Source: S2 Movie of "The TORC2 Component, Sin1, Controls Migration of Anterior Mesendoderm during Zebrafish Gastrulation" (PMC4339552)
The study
TORC2 is a kinase complex linked to actin dynamics and cell migration in cultured cells. The authors lower Sin1 with morpholinos in zebrafish embryos and examine the prechordal plate, the anterior-most axial mesoderm, which migrates from the organiser towards the animal pole during gastrulation.

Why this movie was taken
It is the control for a matching sin1 morphant movie. A Tg(-1.8gsc:GFP) embryo was injected with a control morpholino. GFP (green) labels the prechordal plate, among other cells; Histone-2B-mCherry (red) labels nuclei. Z-stacks were taken every 2 min on a spinning disk microscope in the first half of gastrulation; nuclei were tracked in 3D with Imaris and tracks corrected by hand. Single panel, a 3D box whose viewing angle differs between the first and last frames. White dots are probably tracked nuclei and coloured lines their tracks; the colour code and the box's orientation in the embryo are not stated. Printed scale bar 20 µm; clock from 0:00:00 to 0:30:04.

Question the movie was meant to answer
How do individual prechordal plate cells move in a control embryo, in speed, direction and straightness of path?

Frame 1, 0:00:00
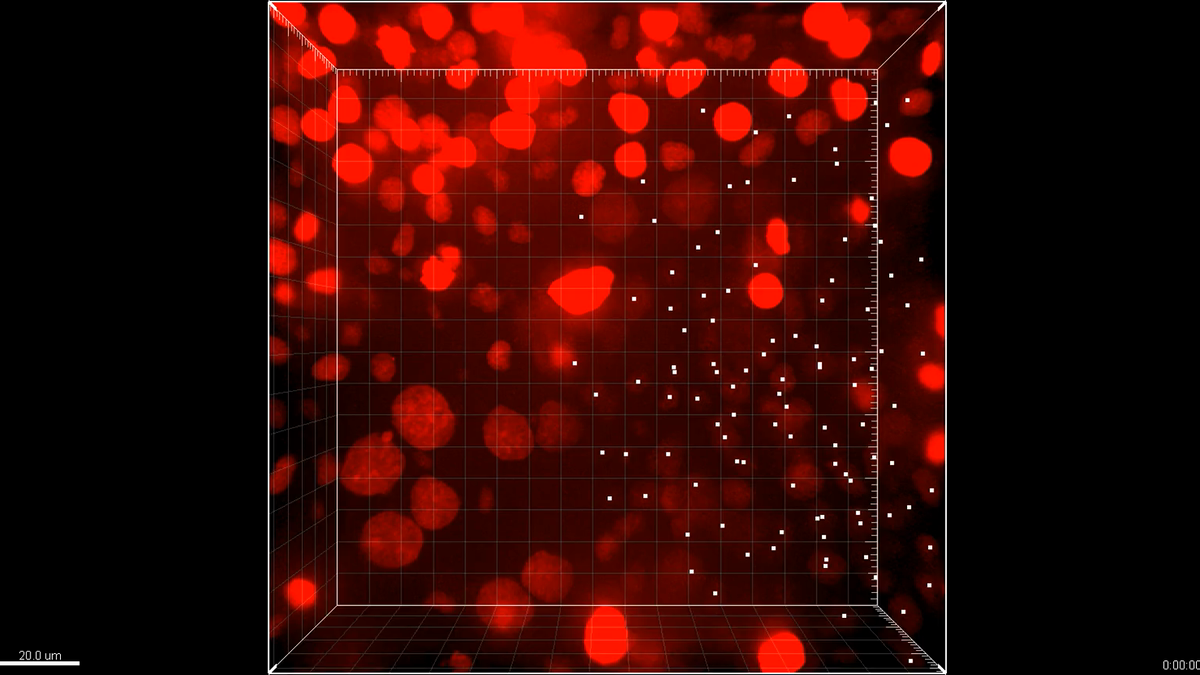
In this embryo, prechordal plate cells are taking part in gastrulation. Having internalised at the organiser, these cells are known to crawl as a cohesive group between the overlying ectoderm and the yolk, leading the axial mesoderm towards the animal pole. Work in zebrafish shows that actin-rich protrusions and E-cadherin contacts let each cell pull forward while staying with its neighbours. TORC2, which needs Sin1, could act on that actin machinery; this control embryo, with Sin1 intact, sets the normal speed, direction and straightness.

At time zero the group is marked only by its positions: about a hundred dots, probably tracked nuclei, form a loose but continuous population on one side of the volume. No tracks have accumulated, and no gsc:GFP is evident, so the dots' identity as prechordal plate rests on the authors' selection. H2B-mCherry shows many other nuclei, mostly compact and rounded, with very uneven brightness that probably reflects unequal label inheritance as well as depth. A few pale nuclei are much larger, roughly 15 µm across, and may belong to the enveloping layer or yolk syncytial layer. One bright, lobed nucleus could be dividing or dying. Whether the cells are already migrating cannot be told from one time point.

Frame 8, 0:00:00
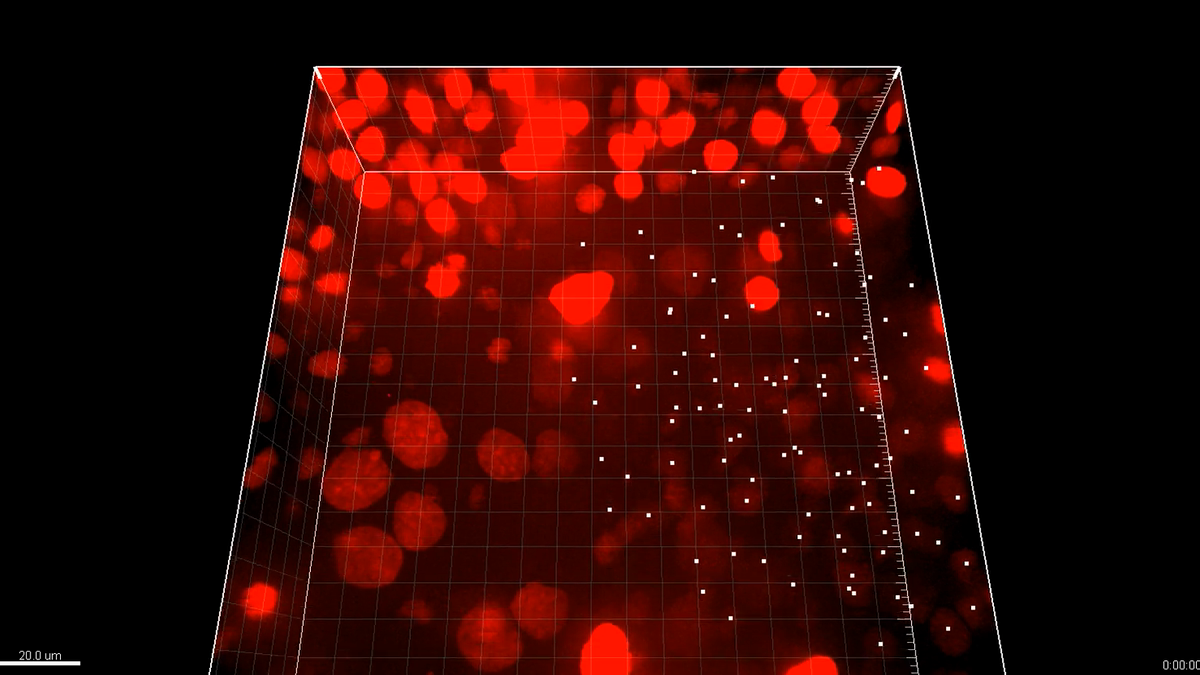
The prechordal plate cells have not visibly moved, because no biological time passes here: the clock stays at 0:00:00 while the imaged volume is tilted, and no tracks have formed. The apparent sliding of marked positions past nuclei is therefore parallax and says nothing about migration.

It does say something about tissue depth. Many marked positions shift more than bright nuclei at a similar height in the volume, and some shift less, so the marked cells do not lie in one sheet. Many seem to sit farther from the viewer than the bright nuclei, which would fit internalised mesendoderm beneath ectoderm if the embryo is viewed from outside, but the orientation is not stated. The group therefore probably occupies several cell layers, so speed and straightness have to be measured in 3D. The lobed nucleus is unchanged, as expected within one time point, so division or death remains unresolved.

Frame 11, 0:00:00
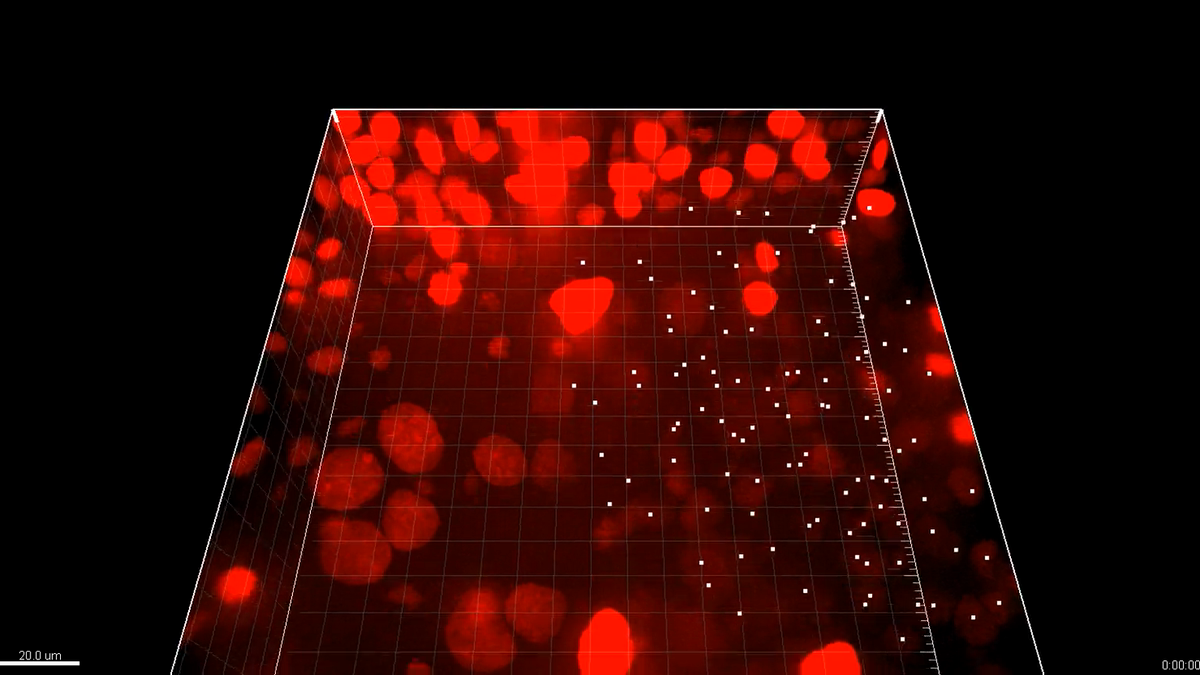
The prechordal plate cells still have no chance to move: the clock remains at 0:00:00, no tracks have formed, and the nuclei keep their shapes while the view tilts further. Migration, speed and straightness therefore remain untested, and the shifts between marked positions are parallax.

The extra tilt strengthens the case for a group several cells deep. Two marked positions that almost overlapped, just beside the large bright nucleus, now separate, and other close neighbours shift by clearly different amounts, so these cells are stacked in depth. In such a stack, inner cells probably have neighbours on all sides, while outer ones also face ectoderm or yolk.

The large pale nuclei, by contrast, shift together as a smooth set, suggesting that they lie at similar depth. That fits a thin layer such as the enveloping or yolk syncytial layer, but does not distinguish between them.

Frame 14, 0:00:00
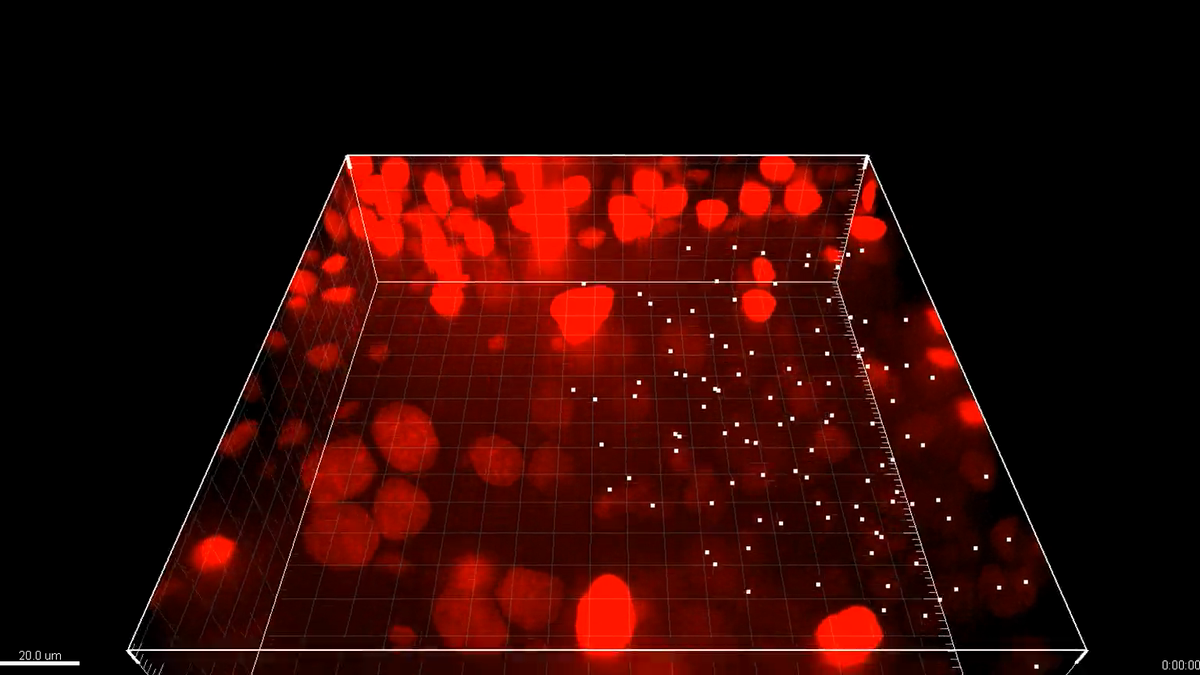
The prechordal plate cells are still held at a single moment: the clock stays at 0:00:00, no tracks have formed, and nuclear shapes differ only as expected from a changing viewpoint. Control speed, direction and straightness remain unmeasured.

The more oblique view adds support for a group several cells deep. At least two close pairs of marked positions, near the large bright nucleus, swap their order smoothly as the view tilts, so the partners lie at different depths rather than side by side. Apparent neighbours are therefore not necessarily touching, which matters for any guess about which cells could pull on each other through E-cadherin.

The brightest nuclear cluster, at the far end of the volume, looks drawn out along the depth axis. This is probably axial blur, so it should not be read as elongated or dividing nuclei. The large bright nucleus shows no sign of splitting, but without elapsed time its state stays open.

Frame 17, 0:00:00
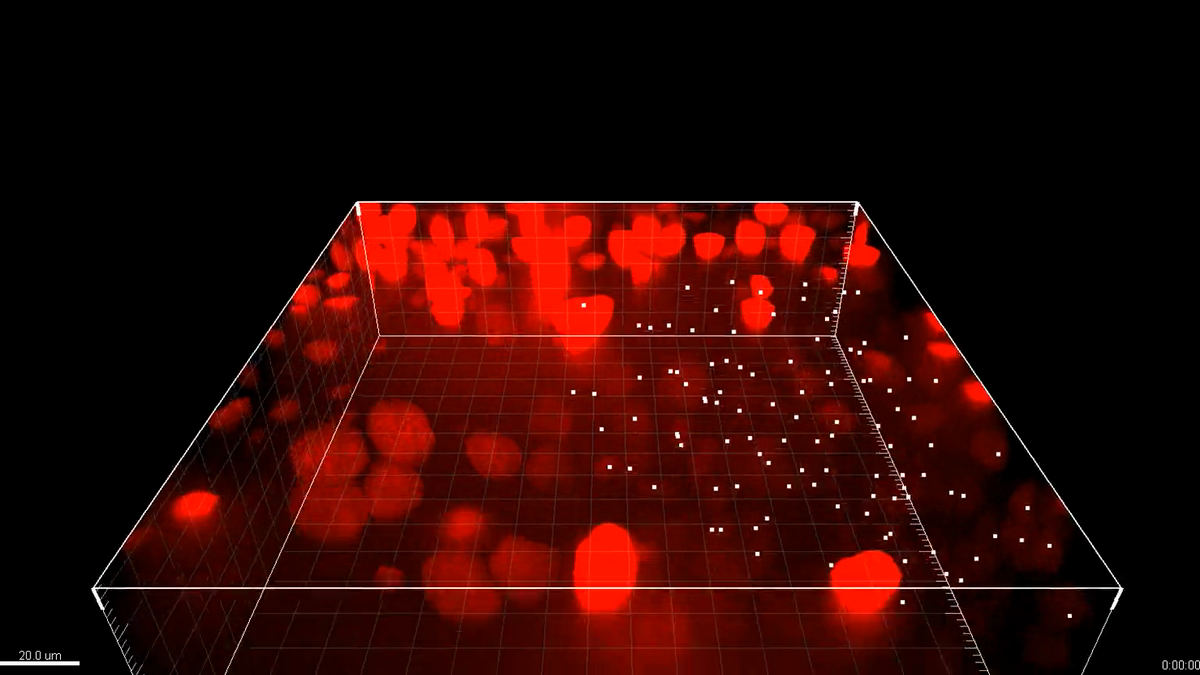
The prechordal plate cells still have no time in which to migrate: the clock reads 0:00:00, no tracks have formed and nuclei change only with viewpoint, so control speed, direction and straightness remain unmeasured.

The flatter view does help sort the layers. The brightest nuclei shift as though they lie within about 5 µm of one face of the volume, and nearly all marked cells spread below them, down to roughly 35 µm. If that face is the embryo's outside, this order would fit ectoderm over internalised mesendoderm. The large pale nuclei shift as though about 11-19 µm down, deeper than the bright nuclei but level with the upper half of the marked cells rather than beneath them. That argues against the enveloping layer, which should be outermost, yet gives no clear support for the yolk syncytial layer unless the yolk surface lies shallower beside the group than under it. The box's orientation is not stated, so this stays tentative.

One marked position now overlaps the large, lobed nucleus, but it slid there from its edge without elapsed time. It therefore lies at a different depth and probably belongs to another cell.

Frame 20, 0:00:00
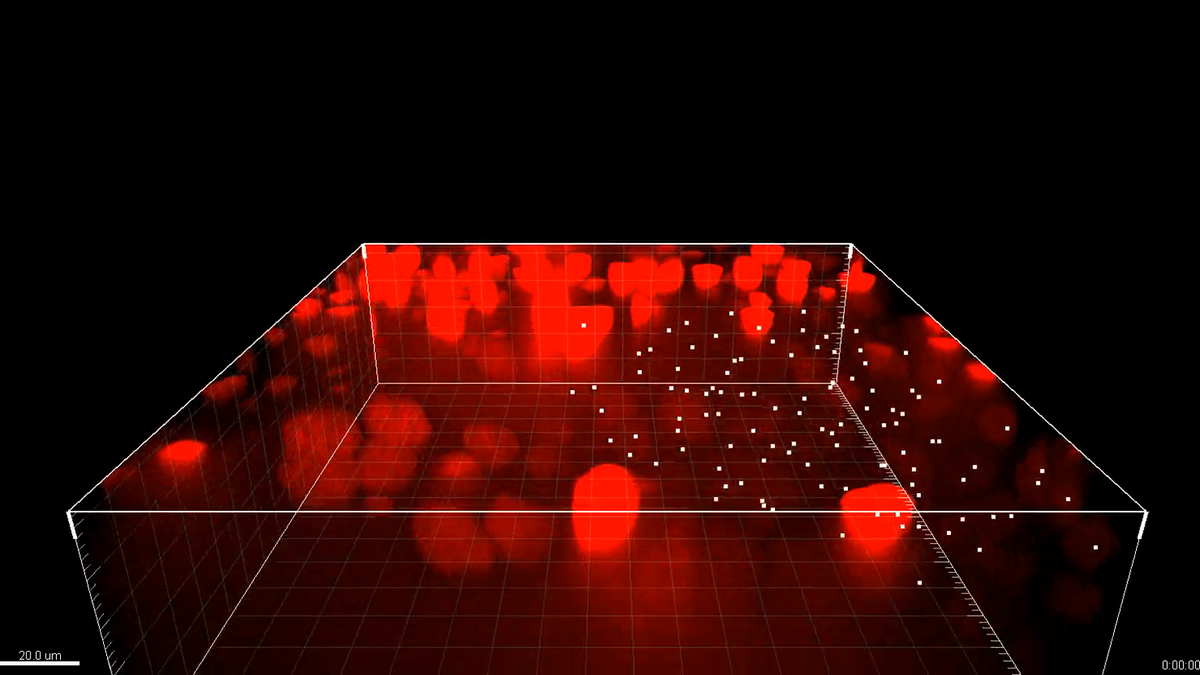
The prechordal plate cells are still held at one instant: the clock stays at 0:00:00 and no tracks have formed, so nothing can yet be said about control speed, direction or straightness.

Now seen at a flatter angle, several marked cells lag behind the large bright nucleus beside them, which slides across their positions. They therefore seem to lie deeper than this nucleus, as expected if internalised mesendoderm sits beneath ectoderm and the near face is the embryo's outside. Closely paired positions again separate, consistent with a thick group.

The pale nuclei do not form one sharp sheet. The four clustered ones lie within about 5 µm of each other in depth, and the smaller one nearest the group seems a few micrometres deeper, so it closes on a neighbour as the view tilts. All of them shift much like the upper half of the marked cells. Yolk syncytial identity is thus only one possibility; some could be deep mesendodermal or other blastoderm cells.

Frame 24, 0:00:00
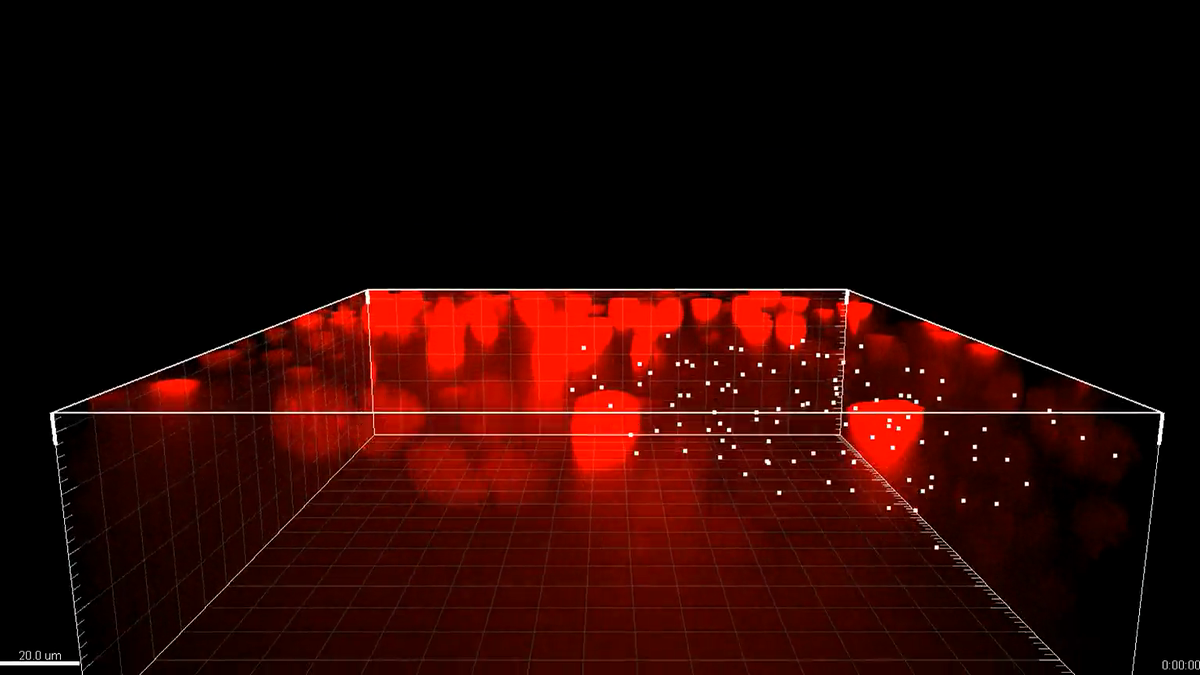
The prechordal plate cells still have no time to move: the clock reads 0:00:00 and no tracks have formed, so control speed, direction and straightness remain unmeasured.

The nearly side-on view now gives a better picture of the tissue's layering. Bright nuclei crowd against one face of the volume, while most marked cells form a broad band beneath that face, again several cells deep. This would fit internalised mesendoderm under ectoderm if that face is the outside. The pale nuclei sit at depths similar to the marked band, which further weakens a yolk syncytial identity. The deepest part holds only diffuse signal, perhaps yolk or simply lost signal.

The large bright nucleus overlapping several marked positions now looks flat-topped and tapered, as do many near that face. They are probably cut by the volume's edge and blurred in depth, so the earlier suggestion of division or death from a lobed outline has little support.

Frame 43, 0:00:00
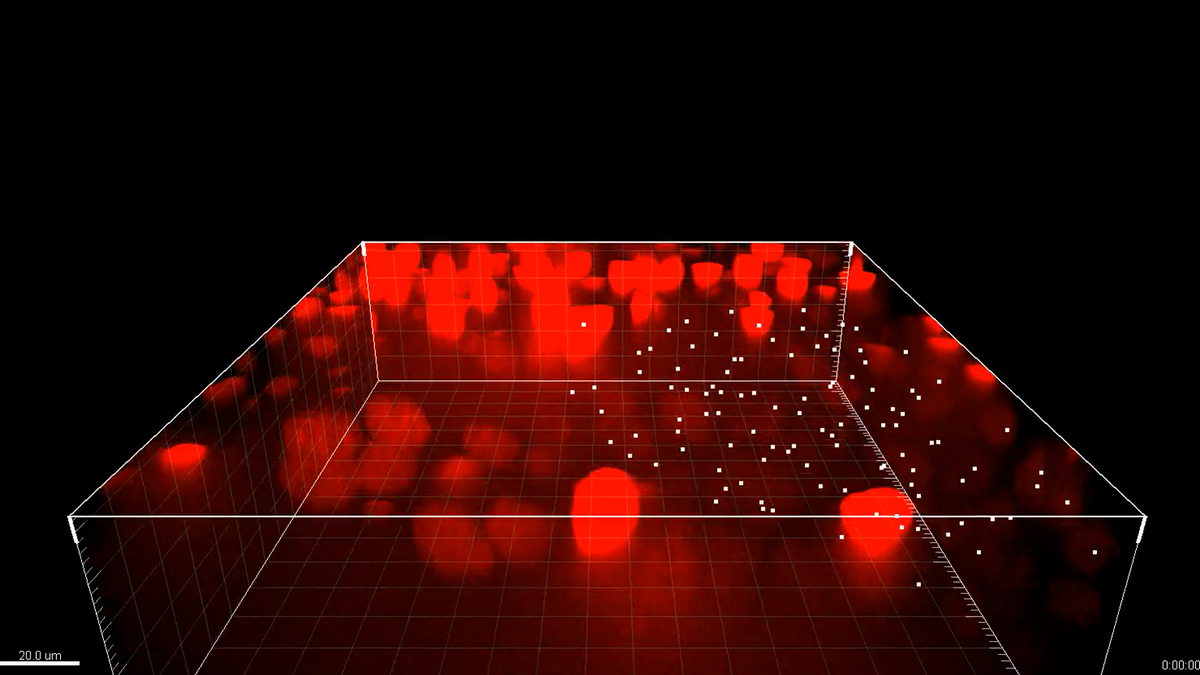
The prechordal plate cells remain at one instant: the clock reads 0:00:00, no tracks have formed, and as the view passes through edge-on and tilts back, nuclei and marked positions regain their earlier arrangement. That reversal supports parallax, leaving control speed, direction and straightness unmeasured.

Edge-on, marked cells span much of the imaged depth, from just below the face with bright nuclei downward, so the group is thick rather than a single sheet. Yet depth alone does not separate them from their neighbours: the pale nuclei lie at overlapping depths beside the group, and one large bright nucleus with a rounded, apparently uncut top also lies below that face, with no marker on it in the present view. These unmarked cells could be neighbouring mesendoderm or other blastoderm. The authors therefore probably chose the tracked cells by gsc:GFP or by position within the tissue, but with no GFP evident here, that remains a guess.

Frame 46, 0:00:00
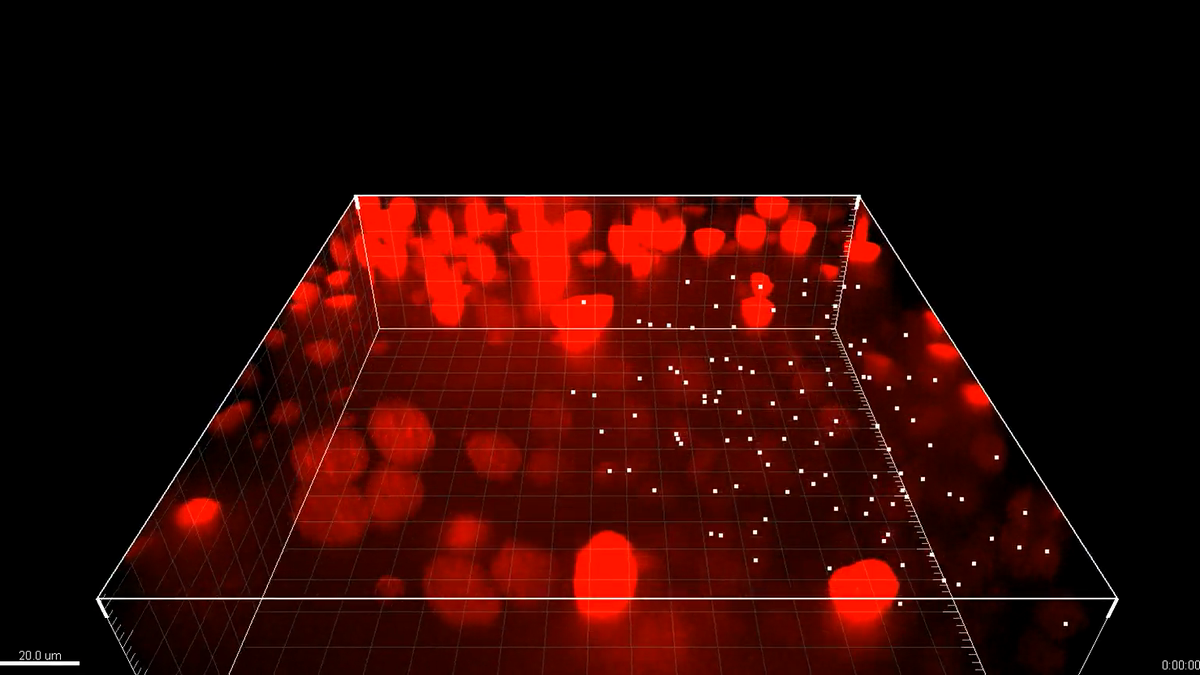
The prechordal plate cells are still held at one instant: the clock reads 0:00:00 and no tracks have formed, so their control speed, direction and straightness remain unmeasured.

The opening view gives better evidence that the marks follow real nuclei. Along the dim flank of the group, several marked positions keep nearly the same offset from faint, rounded H2B-mCherry nuclei as the view tilts, so mark and nucleus probably share a depth. Many tracked cells would then carry little visible label, probably through uneven inheritance or signal loss with depth. By contrast, the bright nucleus near the group's edge sheds the marks that overlapped it, so those marks belong to other cells.

The pale nuclei that merged in the flatter view now resolve into at least four separate, rounded bodies. Their smooth outlines suggest interphase, but do not show whether they lie in separate blastoderm cells or the yolk syncytium.

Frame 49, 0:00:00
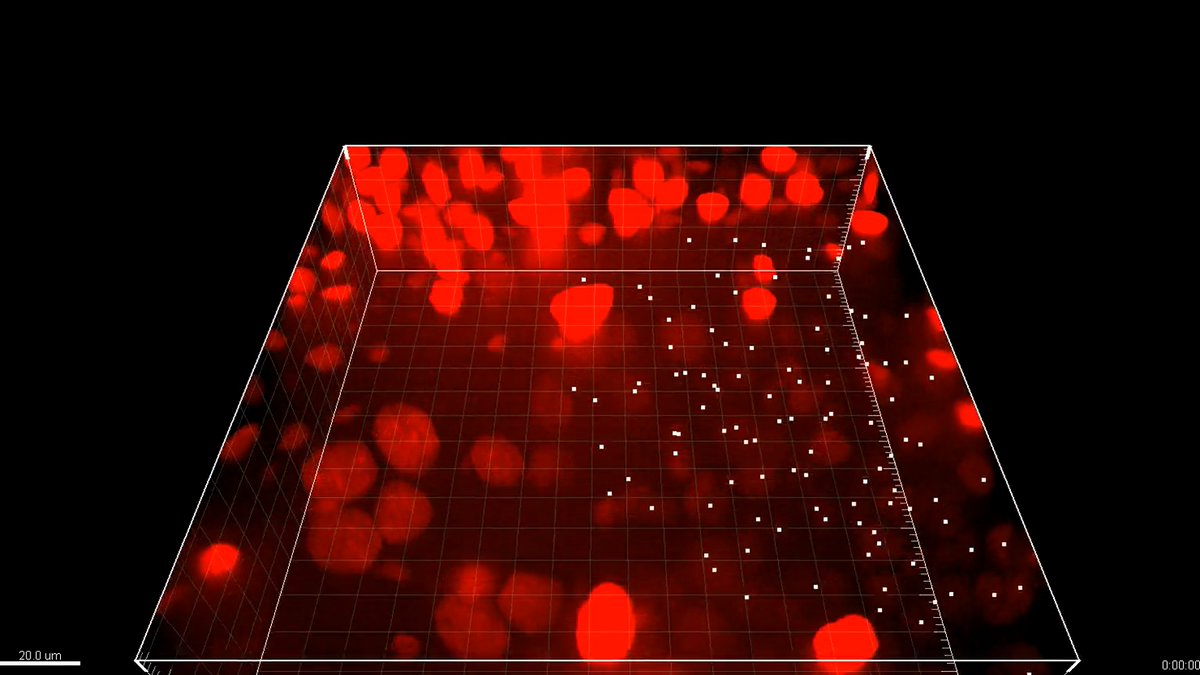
The prechordal plate cells still have no time to move: the clock reads 0:00:00 and no tracks have formed, so control speed, direction and straightness remain unmeasured.

Tilting the view more face-on detaches one mark from the large, tapered bright nucleus at the far side of the group and another from the smaller bright nuclear pair nearby. Those marks belong to other cells, probably at different depths. Within the group, a tight trio of marks opens into a pair and a separate third, again showing cells stacked in depth.

The four pale nuclei now stand apart with smooth edges and slightly mottled H2B-mCherry, consistent with decondensed, interphase chromatin. They are large for the narrow gaps between them, leaving little apparent room for separate cell bodies. That keeps yolk syncytial nuclei, known to be large and often clustered, a serious possibility, but depth differences could make the spacing misleading.

